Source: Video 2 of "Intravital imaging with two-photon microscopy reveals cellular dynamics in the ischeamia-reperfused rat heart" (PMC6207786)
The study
The authors build a suction-based stabiliser and use two-photon microscopy to film the beating heart in living, anaesthetised, ventilated rats with the chest opened, in normal hearts and in hearts subjected to ischaemia and reperfusion.

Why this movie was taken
It is part of the basic description of the normal heart, with no ischaemia described for it. The view is the anterior wall of the left ventricle in a transgenic Lewis rat expressing GFP ubiquitously; GFP-positive cardiac myocytes are green. Red is Texas Red-labelled isolectin B4, injected intravenously 10 min before imaging, which binds endothelial cells and so marks the walls of the microvessels. It is a single merged panel. Frames were acquired consecutively at 15 per second and playback is real time; no clock is printed, and the file contains many repeated frames. Scale bar 25 µm. The heart is held by suction under a coverglass, and movement along the z axis is not recorded.

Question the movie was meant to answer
How do individual cardiac myocytes and the capillaries between them behave in the beating heart, and how do their movements relate to one another?

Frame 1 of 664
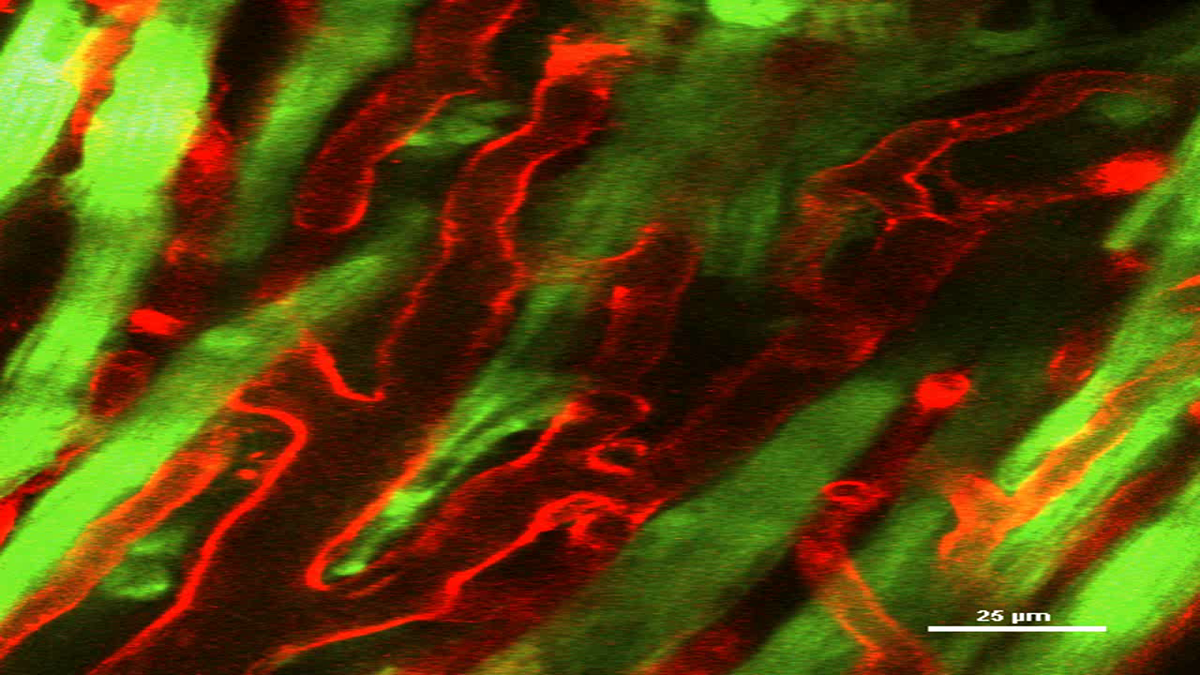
This is the outer wall of the left ventricle in a living rat, where contracting muscle cells and the microvessels that feed them are packed into one moving tissue. Each cardiac myocyte is normally triggered by an action potential passed through gap junctions; calcium release then shortens its sarcomeres, and relaxation follows as calcium is pumped back. Capillaries run among the myocytes, tethered to them by matrix, so each beat should pull and squeeze them. The movie asks how closely the two move together. An anaesthetised rat heart usually beats several times a second, so 15 frames per second gives only a few samples per beat.

Here the myocytes lie roughly parallel as long, GFP-filled rods, with fine lengthwise streaks that are probably myofibril bundles. Their GFP brightness varies widely, probably from uneven expression and depth, so it does not report contraction. Isolectin B4 outlines endothelial walls around dark lumens, mostly following the myocytes, with branches and cross-links between them. Two-walled vessels about 7-9 µm across are capillary-sized; a lumen about 18 µm wide is probably a venule. The lumens look open, but the lectin marks walls, so flow is not shown. Each image is built row by row while the wall may be moving, so sharp outlines do not prove stillness, and one frame cannot fix the cardiac phase.

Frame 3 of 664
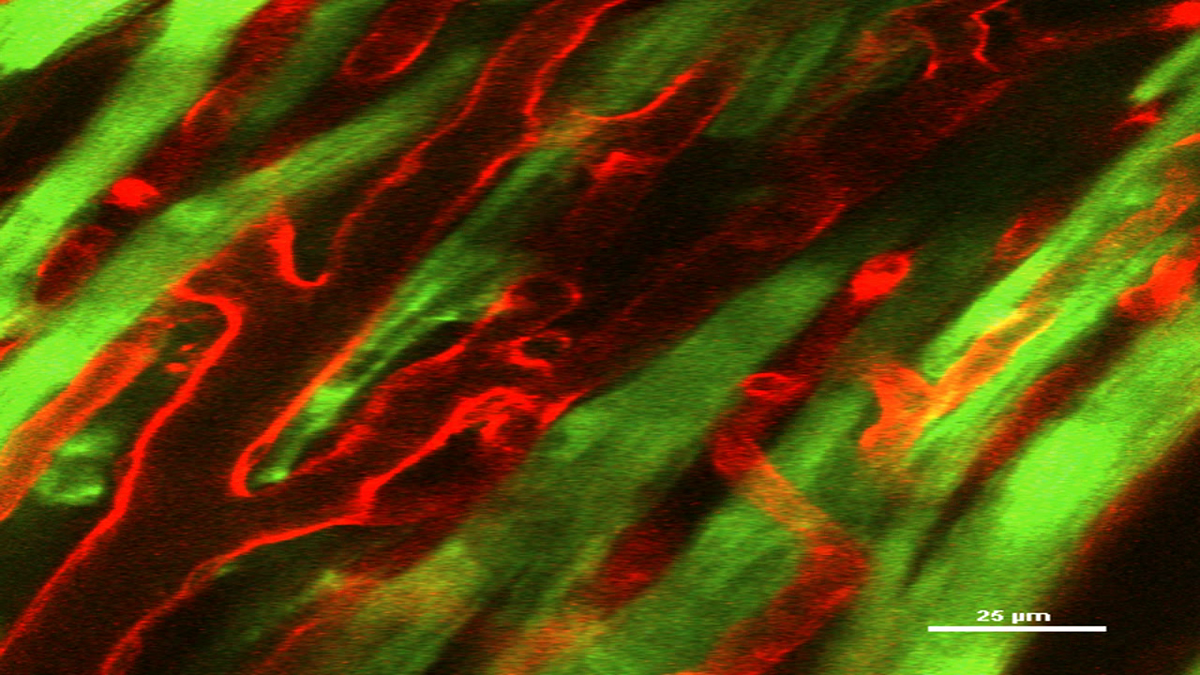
The beating wall carries myocytes and capillaries together as one coupled sheet. Between these frames the tissue moved about 30-39 µm, mostly along the fibres, yet the forked capillary kept its place between the same two GFP-bright myocytes, and the looped vessel still hugs its myocyte. No vessel visibly slides past its neighbour, as expected if matrix tethers endothelium to muscle. These lengths assume a square field, because the scale-bar lettering is stretched sideways; read straight off the bar, distances along the fibres would come out nearly twofold too short.

The force is probably cardiac contraction or relaxation, although breathing could contribute, and two moments cannot say which. Displacement differs across the field, with one end of the tissue moving sideways opposite to the other. This could be real shear or rotation, but it follows the scan rows closely, so much of it is probably motion during line-by-line scanning. Lengthwise sarcomere shortening therefore cannot be read from these shape changes. Across the fibres the test is cleaner: the hooked endothelial wall and the bright endothelial profile, caught almost at the same instant, are about 78 µm apart against 80 before, a hint that the tissue between them has narrowed slightly.

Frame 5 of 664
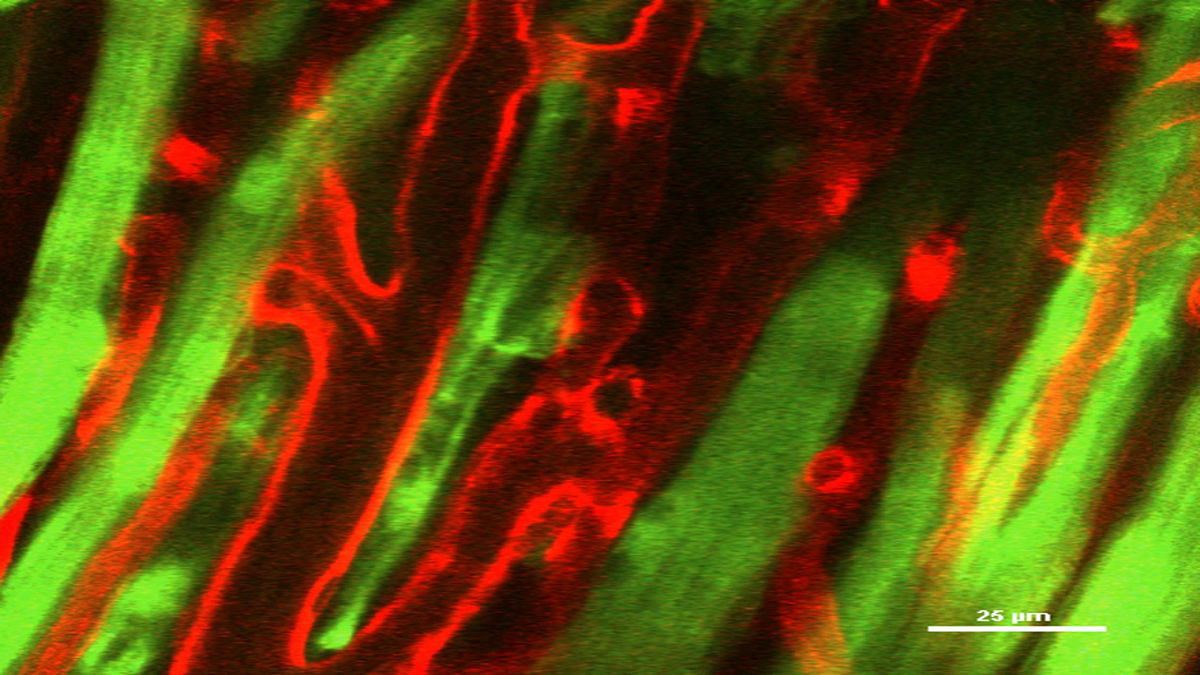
The ventricular wall is being carried through another part of its motion, and myocytes and vessels again keep their order. The GFP-positive myocyte enclosed by the looped vessel, its flanking capillaries and the wider, open lumen beside it all moved sideways about 7-10 µm, which supports mechanical coupling through matrix. Across the fibres, the hooked endothelial wall and the bright endothelial profile drew together from about 78 to 76 µm; scanned nearly together, they suggest a small real narrowing of the tissue between them, although tilt or a change of depth could contribute.

The same myocyte now looks about half again as long: the vessel loop around one end moved about 40 µm along the fibres while the fork beyond its other end moved about 17 µm the opposite way. Rat subepicardial sarcomeres fixed in systole and diastole differ by only about a fifth (1.57 against 1.93 µm, PMC13057215), so they cannot have stretched that far. The wall was probably moving with the scan, drawing out muscle and vessel alike; any true lengthening is hidden within this.

A small curled endothelial profile has appeared beside the hook, and the vessel fork among the bright myocytes is less distinct, so some shift in depth is likely. No lumen clearly collapses.

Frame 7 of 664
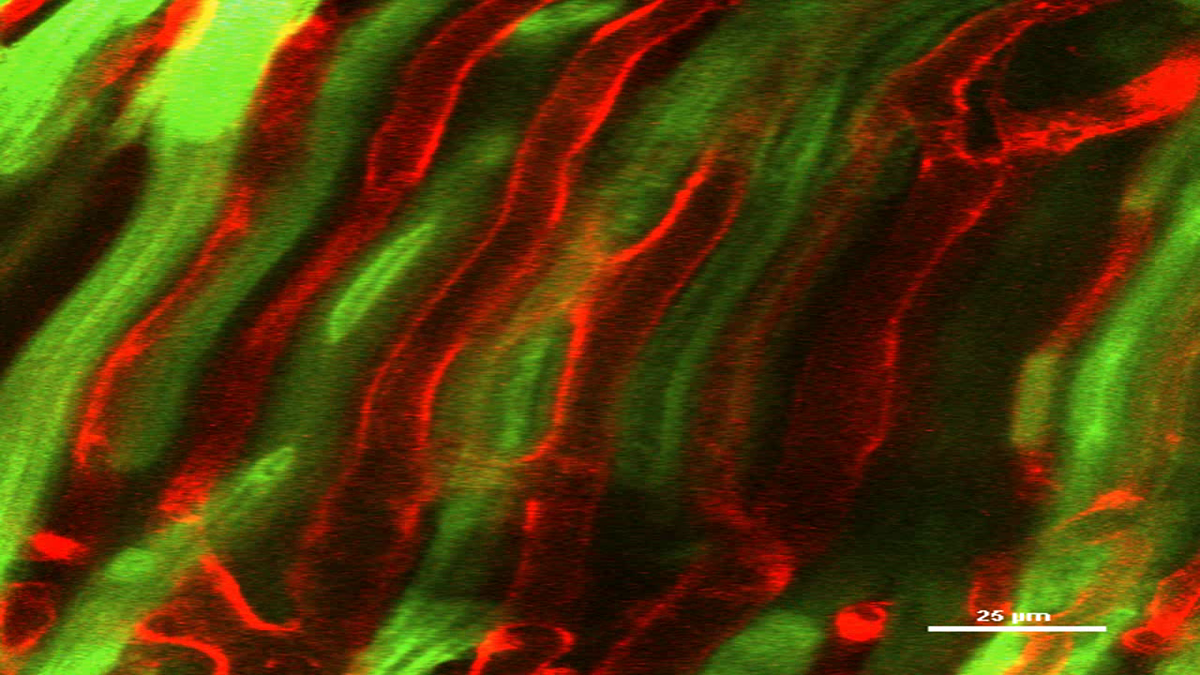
The ventricular wall makes its fastest stroke of the sequence, mostly along the fibre axis, carrying muscle and microvessels together. The hooked endothelial wall and the bright endothelial profile both moved about 87 µm and kept their order, which strongly supports mechanical coupling. They also spread from about 76 to 81 µm apart across the fibres. If contraction drives the stroke, this fits myocytes thickening as they shorten; rapid filling of the chamber could also spread the wall, so the phase stays open.

For part of this image the tissue ran ahead of the scanning line, which then crossed the same cells forwards, backwards and forwards again. The vessel fork appears twice, and the tall, sinuous myocytes and capillaries in the middle are one narrow band of tissue drawn out and mirrored. That band filled about 15% of the first image and fills about 60% of this one. The bends are therefore not buckling, and the elongated cells are not newly arrived tissue or stretched muscle. A square field would put the wall's peak speed at about 2.5 mm/s or more. Sarcomere shortening along the fibres remains hidden. Lumens still look open, but blood flow remains unseen.

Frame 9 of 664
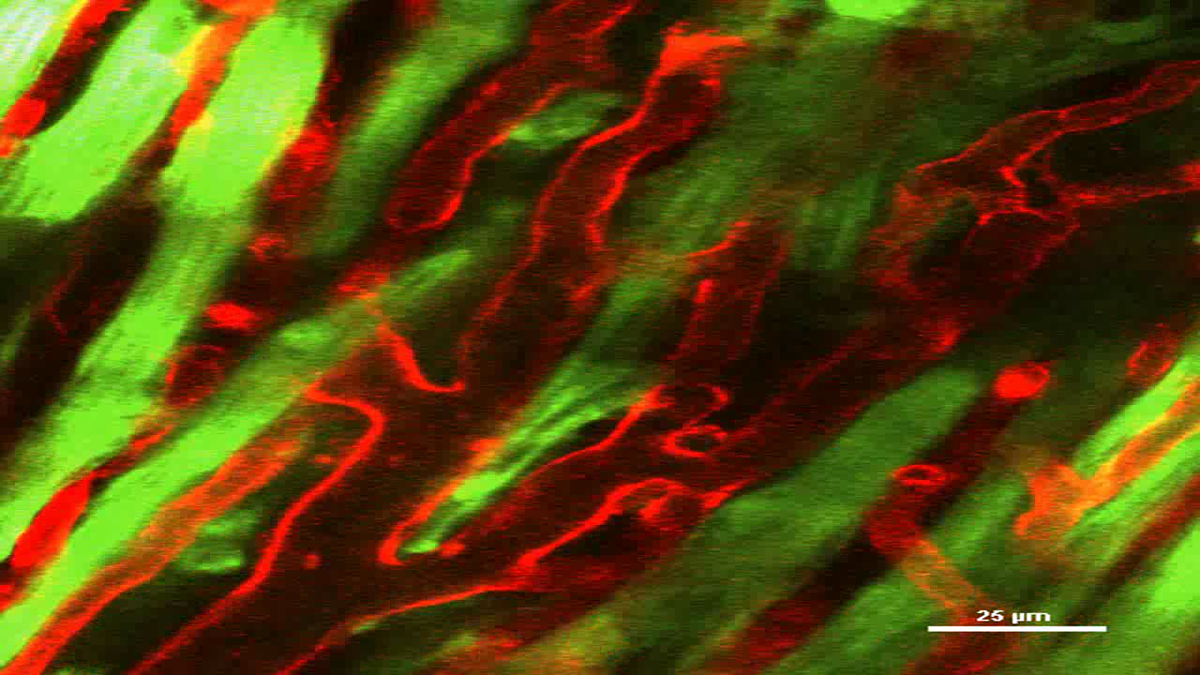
The ventricular wall swings back along its fibre axis, completing roughly one beat since the first view. A hooked endothelial wall, a bright endothelial profile and the streaked GFP-positive myocyte between them all travel about 64 µm in nearly the same direction. The two vessel landmarks remain about 80 µm apart across the fibres, against 81 before. This shared path fits firm matrix coupling and shows little slip between muscle and vessels.

The tissue at the opposite end of the field shifts only about 16 µm, roughly the other way. The bright profile and the vessel junction beyond it therefore fall from about 125 to 49 µm apart. No myocyte shortens that much; the earlier spacing was inflated by tissue scanned more than once during the fast stroke, and this one is compressed because the wall now moves against the scan. Contraction or relaxation is the likely driver, but which is which remains unresolved.

The abrupt GFP step in one myocyte column persists as the tissue moves, suggesting a bright cell joined end to end to a dimmer one, probably at an intercalated disc. GFP is too large to pass through gap junctions, so electrically coupled neighbours can differ in brightness.

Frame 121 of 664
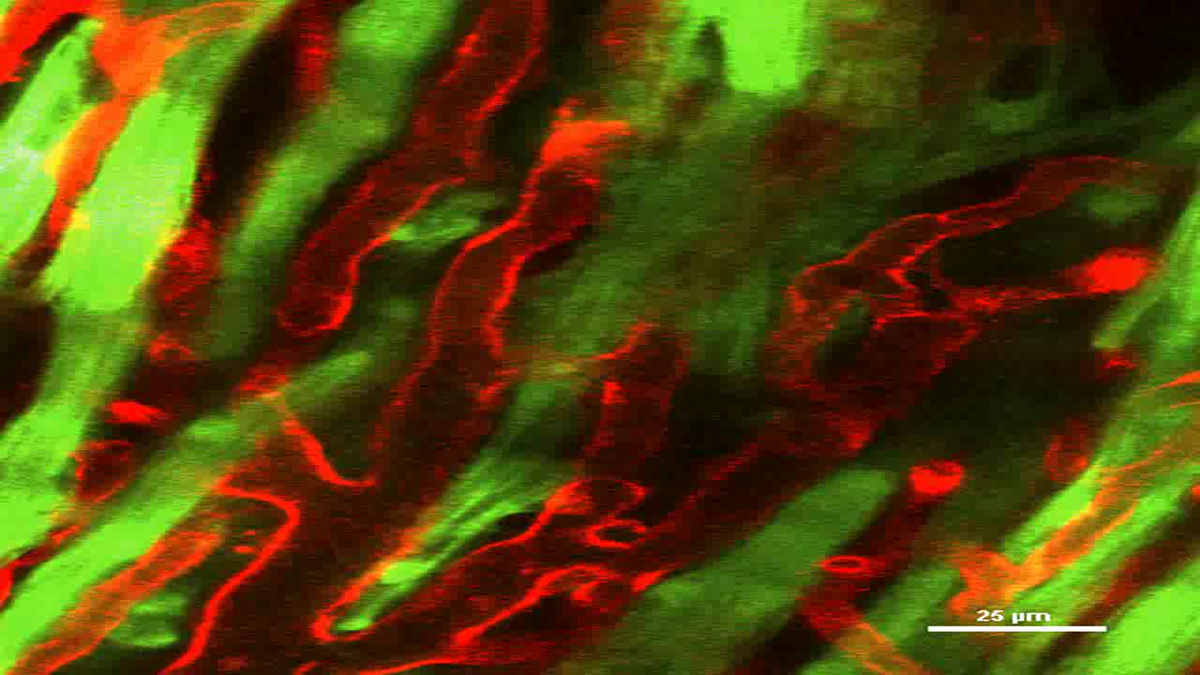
After about 13 more beats, the myocytes and microvessels return almost exactly to their earlier arrangement, so the wall is deforming reversibly. The hooked endothelial wall, the bright endothelial profile beyond it and the streaked GFP-positive myocyte between them keep their order, and the two vessel landmarks are about 81 µm apart, against 80 before. Matrix tethers and cell junctions probably restore this arrangement as the muscle cycles through contraction and relaxation.

Much of the field is offset by about 27 µm from the last view, and about 22 µm from the first. The scan does not divide evenly into the beat, so each view catches a slightly different cardiac phase; breathing or small movements beneath the suction could add to this. The profile-to-junction spacing is again about 49 µm, so that compressed view recurs; a similar timing of scan and beat reproduces it without measuring true shortening. The curled vessel profiles also return, so any depth shift is largely reversible.

The GFP step still has a ragged edge, supporting an intercalated disc. Lumens look open and myocytes retain GFP, with no visible lasting change, though flow and contractile force remain unmeasured.

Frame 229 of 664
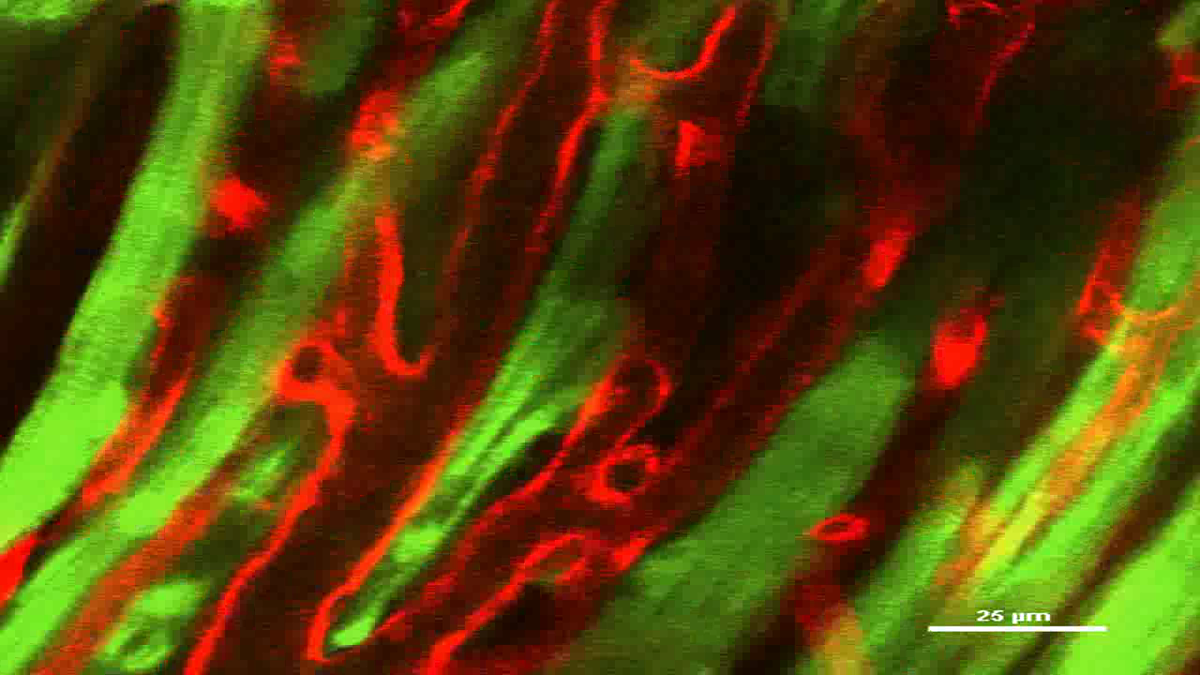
The ventricular wall keeps deforming reversibly after about 13 more beats, with no visible lasting injury or rearrangement. Over the same interval the cross-fibre spacing has its own beat-locked rhythm: the hooked endothelial wall and bright endothelial profile, scanned almost together, are now about 75 µm apart, the narrow end of a cycle that reaches about 81 µm. They draw together gradually through most of each beat and spread again during the fast stroke. This change of about 8% is probably real tissue narrowing, though tilt or depth could add to it. It repeats closely from beat to beat, so it is not slip.

Along the fibres, the cross-vessel junction and small endothelial ring are now about 98 µm apart, against 43 µm before. Sarcomeres cannot lengthen that much, so motion during scanning dominates. The ring's rounder lumen is therefore not evidence of capillary opening.

A ring with a thick wall replaces the curved wall beside the hook. Both views recur with the beat, probably as wall thickening or lifting carries tissue through the optical section. Depth shifts reverse, but need not be small.

The dimmer myocyte segment meets brighter GFP at its other end too, which fits cells joined in series.

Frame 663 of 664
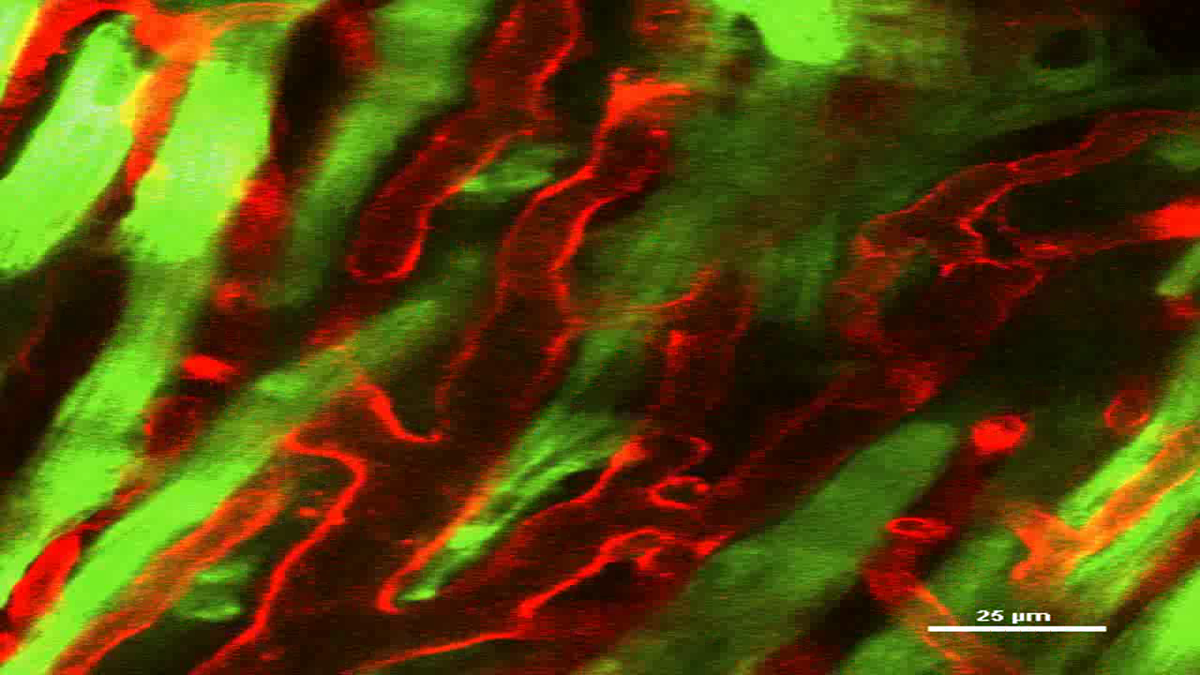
The ventricular wall is still cycling reversibly, and myocytes and microvessels still move together at the end of the movie, about 50 beats later. The hooked endothelial wall and the bright endothelial profile lie only about 20 µm from the last view and are about 80 µm apart again, against 75 before. That difference belongs to the beat: the spacing has returned to the wide part of the same cycle, so neither net slip nor lasting rearrangement is evident.

The cross-vessel junction and small endothelial ring are again about 45 µm apart, down from 98, and the ring appears as an open curl. The return of this view fits the same timing of scan and beat; recurrence alone would not exclude myocyte shortening, but a twofold change is far beyond it. The curved wall beside the hook also replaces the thick ring again.

Within the latest cycle, the hook makes one abrupt excursion of roughly 105 µm between successive scans, then returns about two thirds of the way in the next; the earlier shifts are smaller. The wall goes out fast, spreads across its fibres, and comes back over a longer time. Contraction may drive the abrupt stroke and relaxation the return, but without an ECG the phases could be reversed. Flow remains unseen.

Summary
The ventricular wall works as a mechanically coupled composite. Myocytes joined end to end normally generate shortening force, and matrix tethers carry the neighbouring microvessels with them. GFP-positive myocytes and lectin-marked endothelium kept their order through excursions of about 100 µm along the fibres. Along-fibre lengths assume a square field, as the stretched scale-bar lettering indicates.

The movie holds about 317 distinct images, or 21-22 s and some 77 beats. The view recurs every 4.1 images (0.27 s), about 210-220 beats per minute. In each beat the wall makes one abrupt stroke, its fastest part lasting about 40 ms, and returns more slowly. In the stroke it outruns the scan at about 2.5 mm/s or more, so frame 7 and one image in nearly every later beat show the same cells repeated and mirrored. Related views recurred at frames 9, 121 and 663, whereas frame 229 caught nearly the opposite phase.

The wall therefore deformed reversibly, with offsets from cardiac phase and perhaps breathing. Some structures were exchanged as tissue moved through the optical section. No lasting rearrangement or GFP loss was visible.

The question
The movie answers this better across the fibres than along them. It clearly shows myocytes and adjacent capillaries moving together: the looped vessel stays around the same myocyte in frames 1, 5, 9, 121 and 663. Two vessel landmarks on either side of several myocytes, scanned almost at the same instant, vary only between about 75 and 81.5 µm apart, repeating within about 0.4 µm at each phase. Gross or lasting slip is therefore unlikely.

That 8% change is the clearest sign of local deformation. The tissue spreads during the fast stroke and narrows gradually over the rest of the beat. Thickening of shortening myocytes could produce it, but so could diastolic expansion of the wall, tilt or depth shifts. The wide lumen narrows with its surroundings, from about 18.5 to 16.6 µm, while a 7.5 µm vessel shows no clear change.

It does not resolve how much individual myocytes shorten. The apparent elongation in frame 5 and the roughly twofold spacing changes along the fibres between frames 121, 229 and 663 exceed the fifth by which rat subepicardial sarcomeres differ between systole and diastole (PMC13057215), so scanning during motion dominates. Contraction and relaxation cannot be assigned without an ECG.

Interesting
First, GFP changes abruptly along one myocyte column, with a ragged edge seen in frames 9, 121 and 663. This probably marks an intercalated disc between cells with different transgene expression, despite the "ubiquitous" reporter. I am moderately confident; connexin-43 or N-cadherin staining, with single-cell GFP measurements, would test it.

Second, compact bodies with intense lectin signal persist beside vessels in frames 1, 9, 121 and 663. They could be vessels turning along the optical axis or perivascular macrophages, which isolectin B4 can also bind. My confidence in either is low; z-stacks of the arrested heart with CD31 and CD68 staining would separate them.

Third, the wider vessels show no clear collapse in any sampled view, so superficial microvessels may stay open through much of the beat. In dog heart, arterioles and venules narrow by roughly a quarter in systole without closing (reviewed in PMC9773169). Confidence is low to moderate, because widths could not be followed through the fast stroke. ECG-gated fast line scans with a plasma dye could measure diameter and flow in each phase.

